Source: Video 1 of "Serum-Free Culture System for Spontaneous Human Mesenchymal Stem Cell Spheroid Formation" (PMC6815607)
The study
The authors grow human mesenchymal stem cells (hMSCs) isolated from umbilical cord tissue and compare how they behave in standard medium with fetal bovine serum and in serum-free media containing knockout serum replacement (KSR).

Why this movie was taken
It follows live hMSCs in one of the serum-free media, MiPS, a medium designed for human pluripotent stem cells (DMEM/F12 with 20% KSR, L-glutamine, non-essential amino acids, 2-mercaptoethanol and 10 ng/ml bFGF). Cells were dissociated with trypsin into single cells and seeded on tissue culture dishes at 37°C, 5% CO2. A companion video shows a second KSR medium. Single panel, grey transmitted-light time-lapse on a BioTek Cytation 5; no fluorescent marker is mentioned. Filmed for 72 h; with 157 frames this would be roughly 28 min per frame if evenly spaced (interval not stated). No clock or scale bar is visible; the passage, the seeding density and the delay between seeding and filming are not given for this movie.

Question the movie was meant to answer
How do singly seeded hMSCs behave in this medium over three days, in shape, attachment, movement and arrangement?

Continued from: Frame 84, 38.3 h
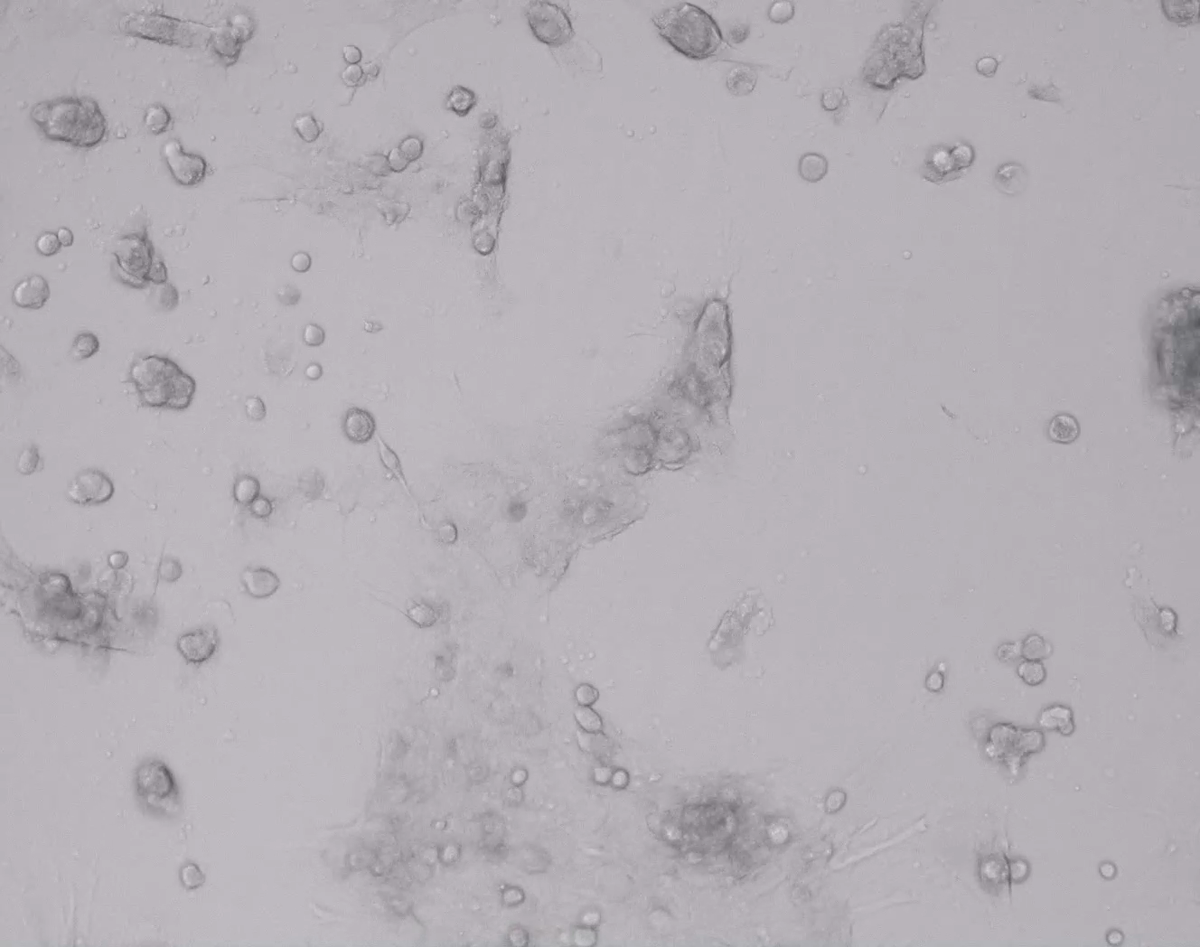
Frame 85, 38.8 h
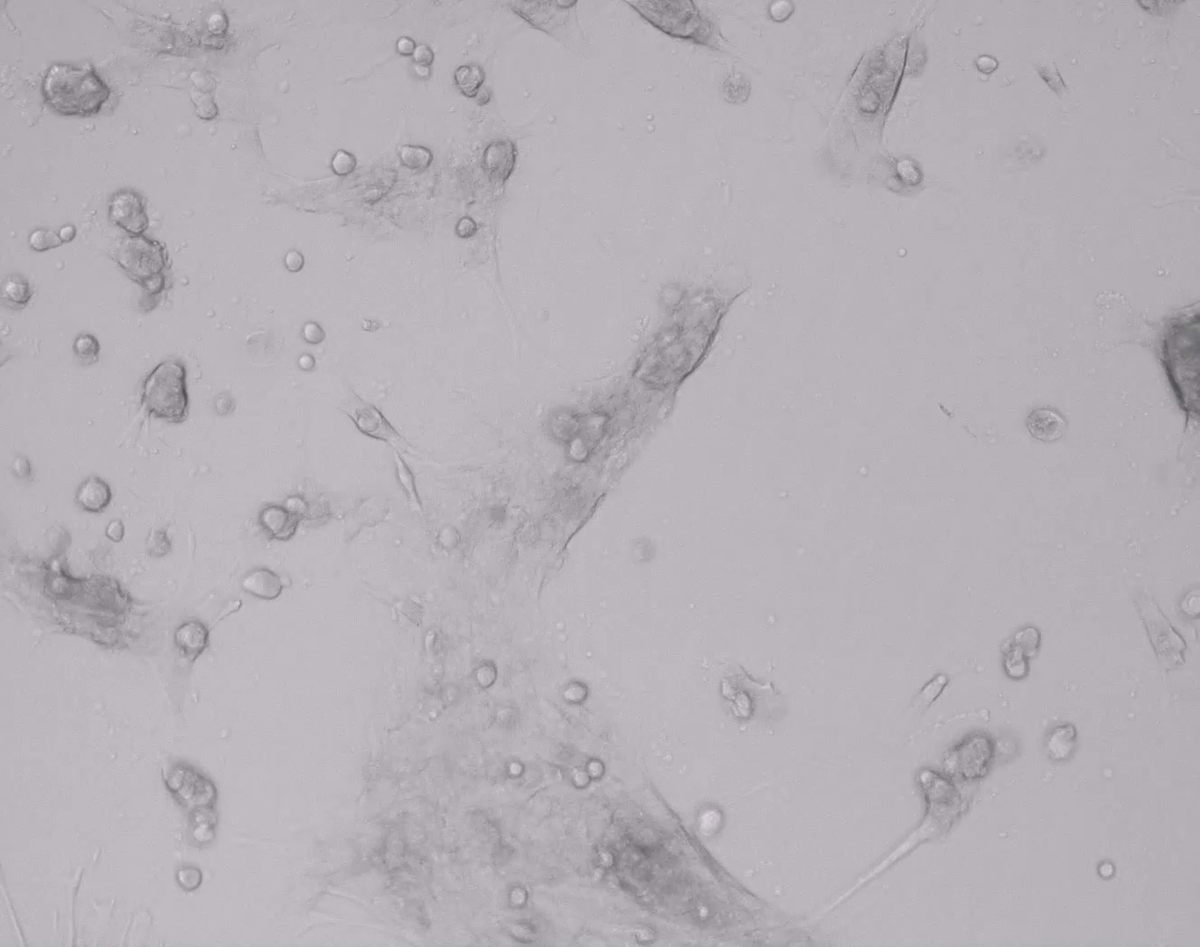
Much of the culture has re-formed its grip on the dish, but this single step probably hides several hours. Nearly every cell has changed place or outline since 38.3 h, including lone round cells in areas that had barely altered in the step before, while the field itself has not shifted. The scene has changed about as much as it usually does over four hours or more, so an unrecorded gap is the likeliest reading. The changes need be neither sudden nor simultaneous, and clock times from here are only nominal.

The bridge's recoiled remnant has stretched into a taut strip with a long smooth edge, beside the low sheet. The upper-left group that had bunched upright lies low again as a sheet holding several round cells. The low sheet's dense mound now has a long concave edge under tension. A spindle lies close to where a round lone cell was, probably the same cell, and the compact cluster on the left has sprouted processes, so machinery for spreading was still working.

The lower-right cluster now meets the low sheet by a long tapered process, lying where the sheet had reached out at 38.3 h. Traction along that link may have drawn it over, though its course was not recorded.

The bridge failed before this gap, in a step when cells away from the contracting groups hardly changed, so its recoil still points to tension; what triggered the failure remains unknown.

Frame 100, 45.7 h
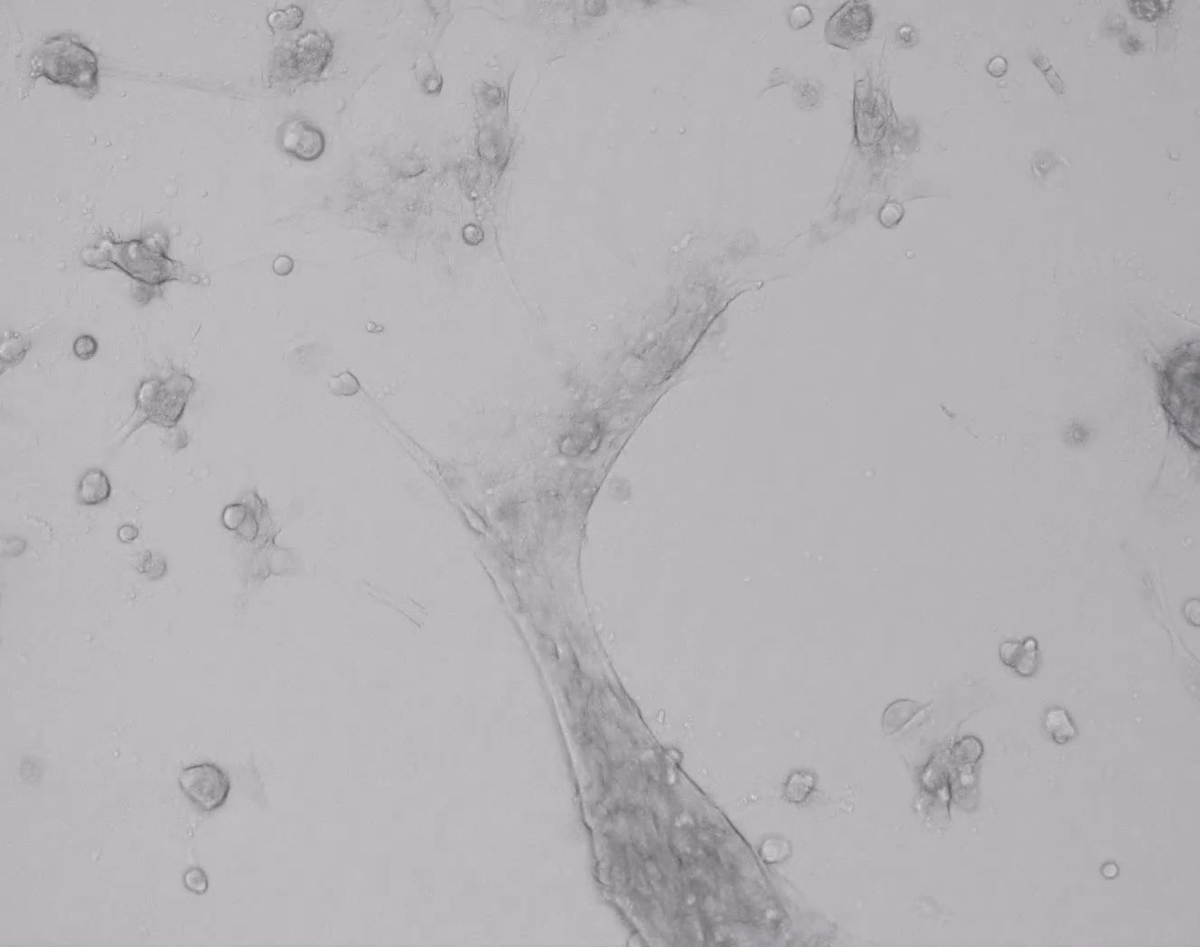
The low sheet has lost its grip along its free edge and collapsed inward into a thick cord, so the evenly shared adhesions I proposed at 38.3 h did not protect it. Until about 42.5 h it stayed broad. By 43.4 h the neck joining it to the central strip had narrowed between two concave edges, with the spindle cells drawn into one of them. At 44.3 h the sheet's outer margin was ragged and pulling inward; within the next half hour that margin recoiled and the sheet lost between a third and a half of its width, while its opposite edge stayed nearly in place. By 44.8 h it was a narrow, dense cord with streaks along its length, and it has changed little since. That suggests a critical loss of adhesions along one side, after which actomyosin pulling between two anchors aligned the cells along the tension axis.

Unlike the earlier bridge, it has not snapped. Its upper end reached the neighbouring spread group by about 44 h, possibly adding an anchor.

Elsewhere, the group at the left edge vanished in one step between 39.7 and 40.2 h, its fate unseen; recoil out of the field is possible. The lower-right cluster lost its long process by 44.3 h, while two upper-left clumps became linked by a taut one.

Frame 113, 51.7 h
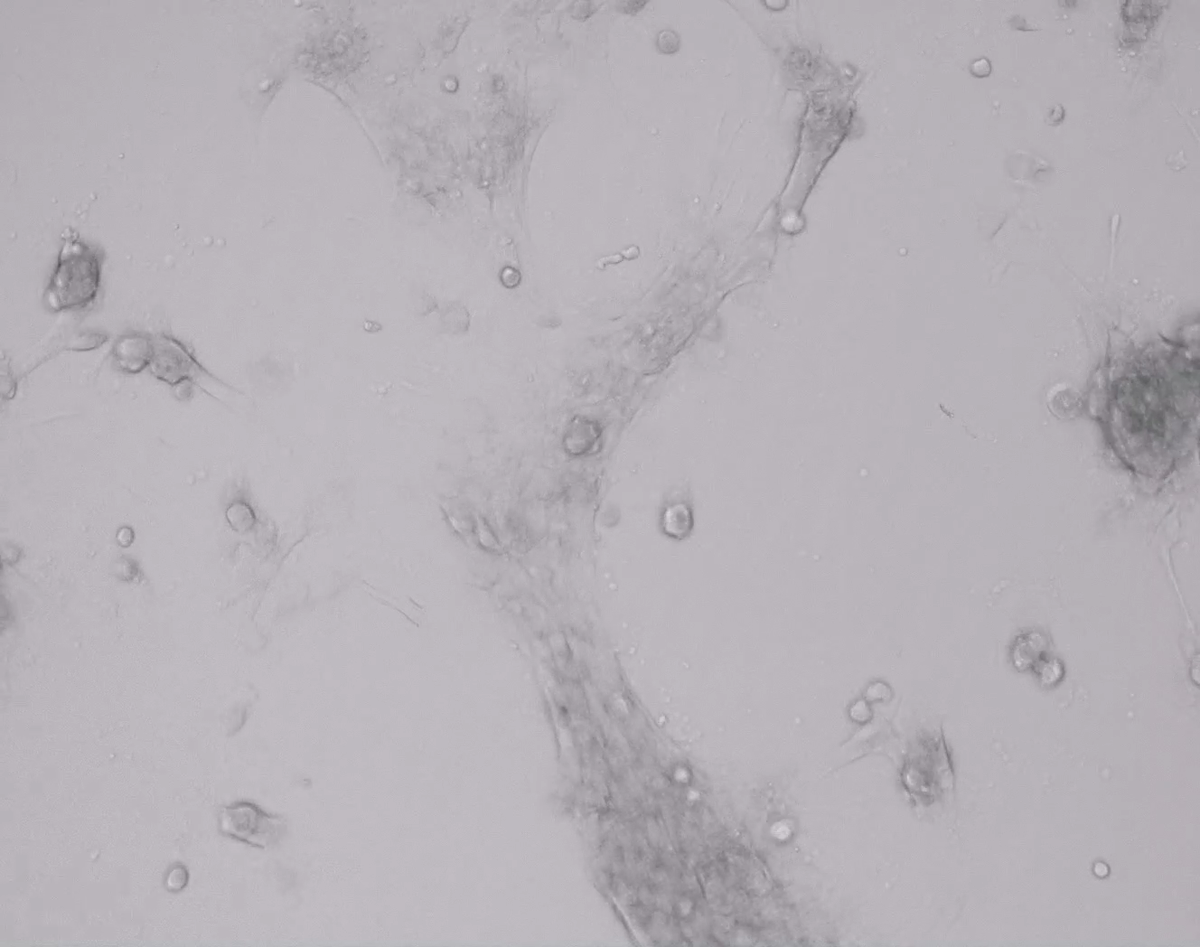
The cord has eased rather than snapped, so the contraction I described at 45.7 h was not a slide toward collapse. Its cells remain joined and elongated along its length, but from about 48.9 h the smooth, concave margins have blurred and frayed, and individual cells stand out in a looser, flatter layer. Probably new adhesions along the cord now share the load once carried by its edges, though lower contractility would look similar. The side process let go between 46.6 and 47.1 h, and a round cell appeared at its base, probably the cell that had sat at its tip, recoiled.

Tension persists at the cord's upper end: the group there took in a neighbouring clump, then by 50.8 h narrowed into a taut strut still linked to the cord.

At the right edge, the dense mass jumped into view between 48.9 and 49.4 h, reaching a round cell while keeping radiating processes. Traction or, given the speed, release of an anchor outside the field could explain this. At upper left, a clump joined the flat patch by 48.9 h, making a concave-edged sheet.

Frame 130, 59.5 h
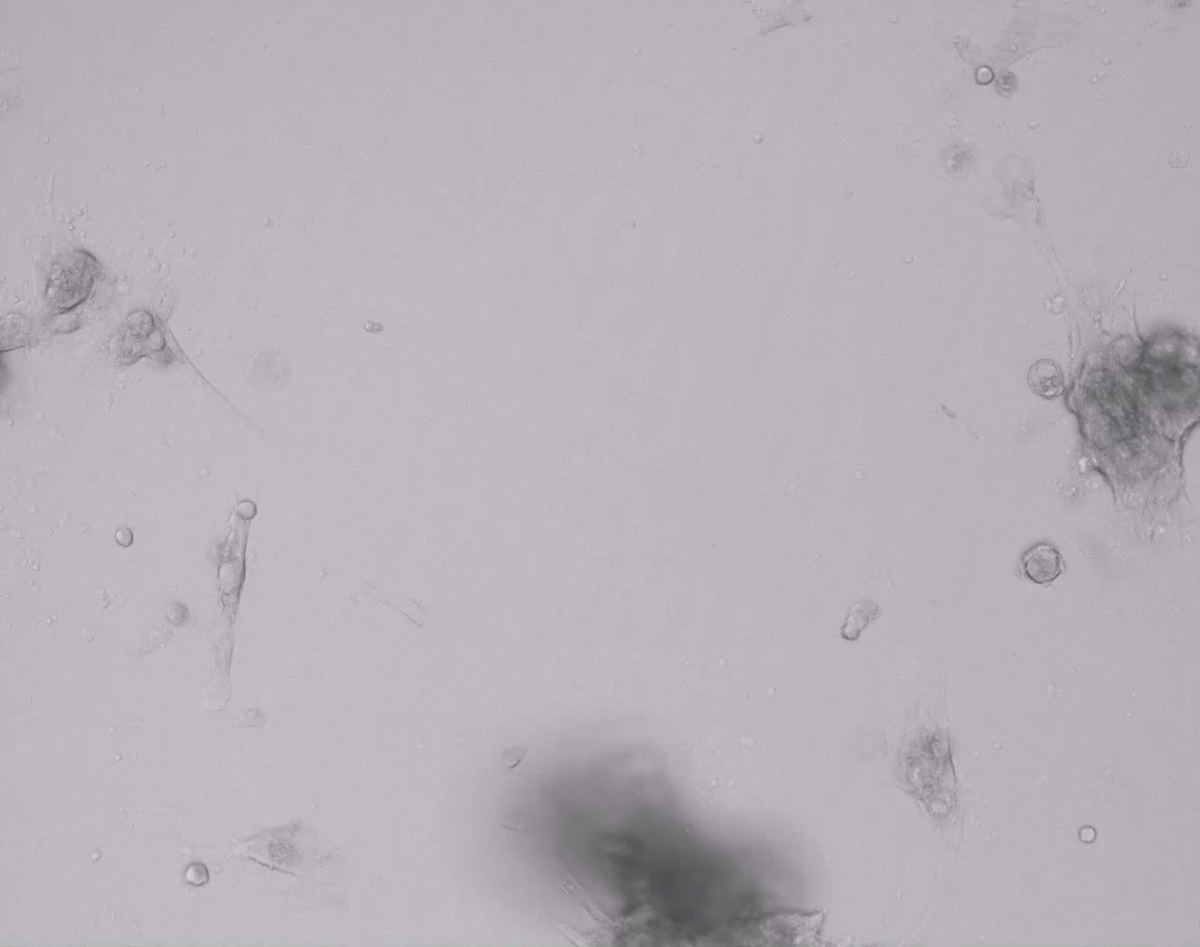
The connected network has torn off the dish as a unit, so the new adhesions I proposed at 51.7 h did not prevent collapse. The first failure was at its upper end: between 58.2 and 58.6 h the bunched strut lost its place and recoiled down onto the top of the cord, trailing a long, taut process toward its old anchor. The cord itself, its middle a thin, broad layer, held until 59.1 h. Within the next half hour the cord, strut and most of the upper-left sheet disappeared, and a dense, blurred mass now rises out of focus above fibres still gripping the dish at the lower edge. Losing the upper anchor probably threw its load onto the cord, and actomyosin then recoiled it toward the lower anchor; whether the sheet joined it or left the field is unclear.

Most of the separate groups beside it stayed put, including the left spindle and lower-right cluster, so a general wash-off is unlikely, though a disturbance could have triggered failure. A few lone cells close to the cord vanished with it, perhaps attached or swept along. The left spindle formed from a rounded cell by 53.1 h and lengthened until about 58.2 h before its upper tip drew in, yet it kept its hold, so individual cells can stay where a contractile sheet cannot. The right-hand aggregate remains compact but anchored by taut processes.

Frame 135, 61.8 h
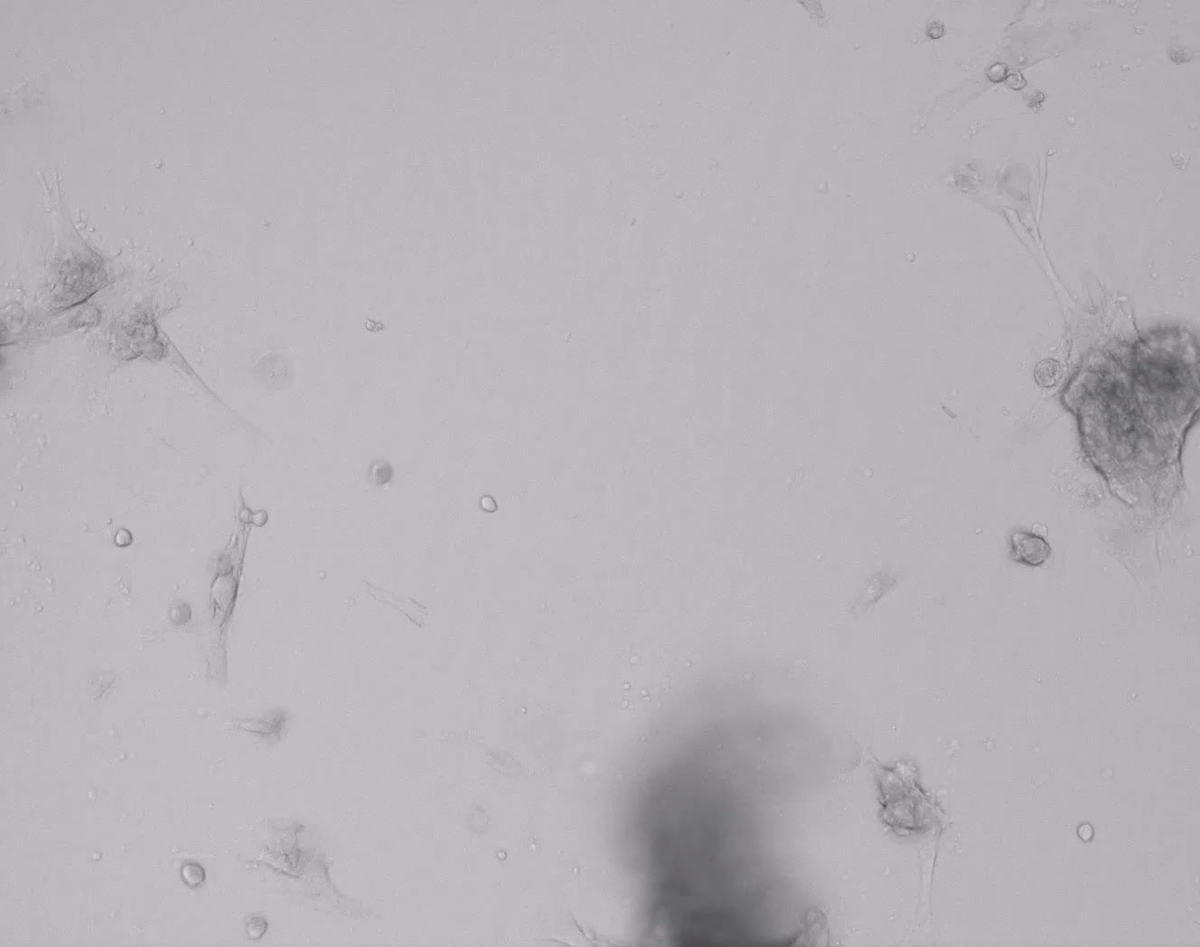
The detached network stays tethered to the dish as a free-standing cell mass rather than floating away, so cell–cell cohesion and a few remaining adhesions at its base have survived the tear. The mass narrows above its foothold at the lower edge, and its out-of-focus upper part shifts, then arches toward the lower-right cluster by 61.8 h. Continued contraction could bend it, but currents could also sway an unsupported mass.

The dish it vacated remains adhesive. A compact cell right of centre flattens between 60.5 and 60.9 h and stays spread, and the upper-left clusters spread low with splayed processes. Round cells appear on bare dish by 60.0 and 60.5 h, probably settling from the medium, perhaps shed by the network.

The lower-right cluster contracts abruptly after 61.4 h, keeping a taut trailing process; contact with the arching mass is not resolved. The right-hand aggregate has smoothed its margin while its upper link to spread cells has strengthened, so compaction and anchorage coexist there.

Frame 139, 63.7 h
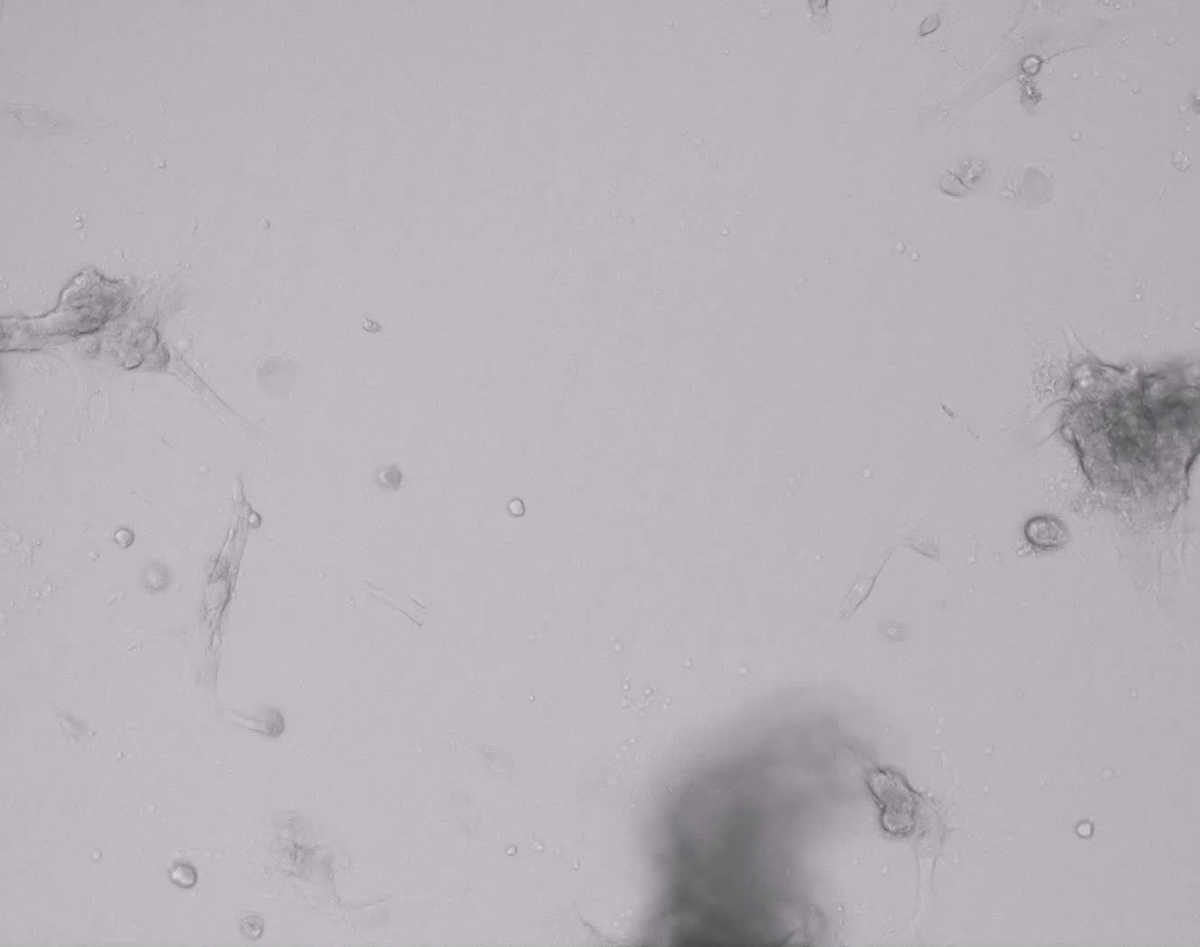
The lower-right cluster now appears physically coupled to the detached mass. A fine strand between them, faint at 62.8 h, is clear by 63.2 h, and the cluster has drawn into a smooth, two-lobed body pointing along it while keeping its trailing process on the dish. That shape suggests it is pulled between two attachments, so the link may help hold the mass in its arch.

At the right-hand aggregate, the upper link I called strengthened has failed: it was thin and beaded at 62.8 h and gone by 63.2 h. The cells at its far end have rounded, and the aggregate has shifted away, its upper part blurring, as expected if a loaded tether released. Short radiating fibres still hold it. Over the same half hour the upper-left clusters bunched up along a thick cord, so a common disturbance remains possible.

Single cells still hold on: the recently flattened one right of centre is now a slender spindle with a long bent process, and the left spindle stays stretched.

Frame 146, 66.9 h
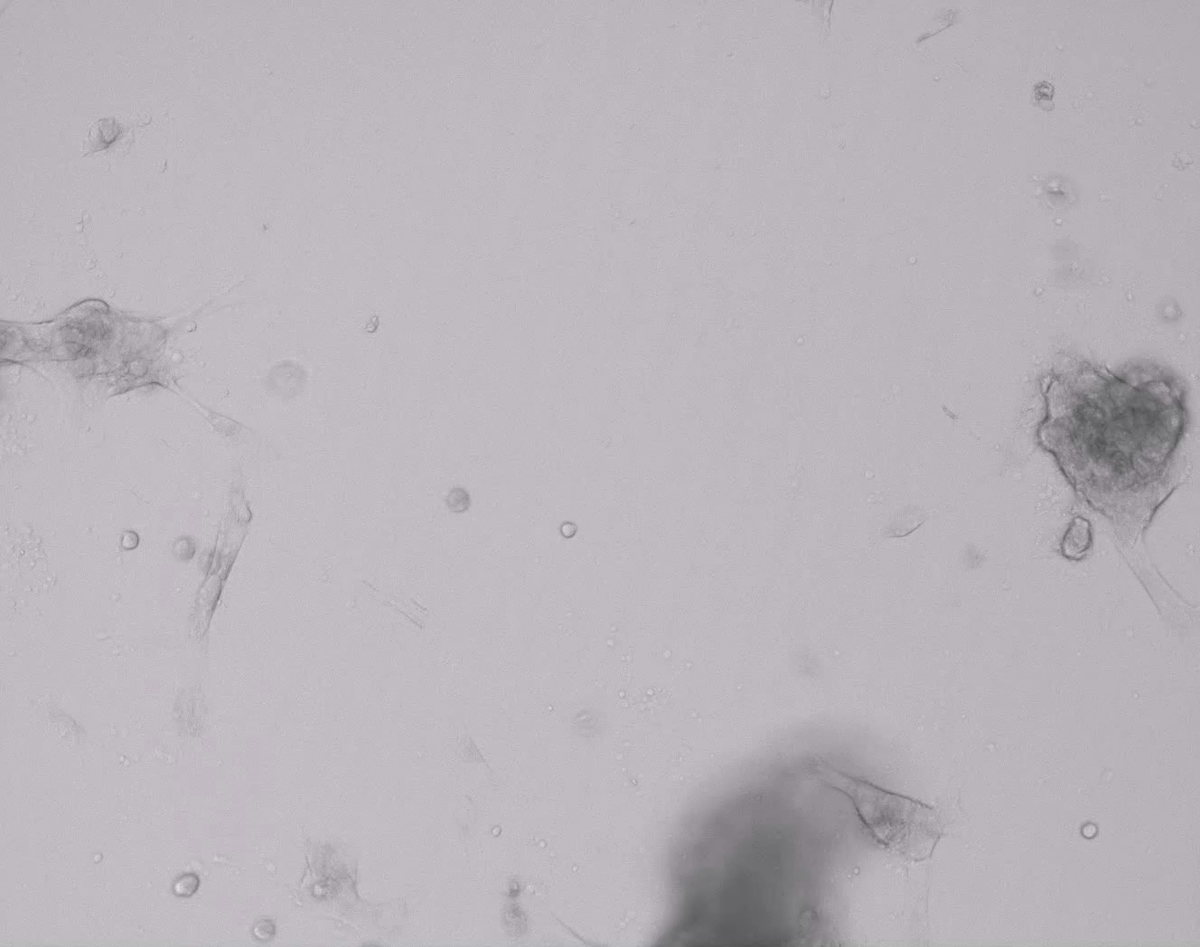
[66.9 h] Load on the tethered cells is being redistributed: some links strengthen while other anchors let go. The lower-right cluster's fine strand to the detached mass has thickened into a tapered, taut-edged wedge, most of it by 65.5 h, and the cluster has flattened between that link and the dish. The mass keeps its arch, so the cluster probably now serves as a real strut, with cohesion and integrin grip working in series.

The right-hand aggregate drew in between 64.6 and 65.5 h, clearing its side at the field edge and rounding up; its lower fibres gathered into one stalk. A neighbouring round cell now touches it.

My note that single cells hold on was too strong. The slender spindle had retracted into a small, compact cell by 65.5 h, with no daughters seen, and a flat cell at upper left had bunched up by 66.9 h. Yet the upper-left clusters re-spread, sending a process almost to the left spindle, so local grip decides each outcome.

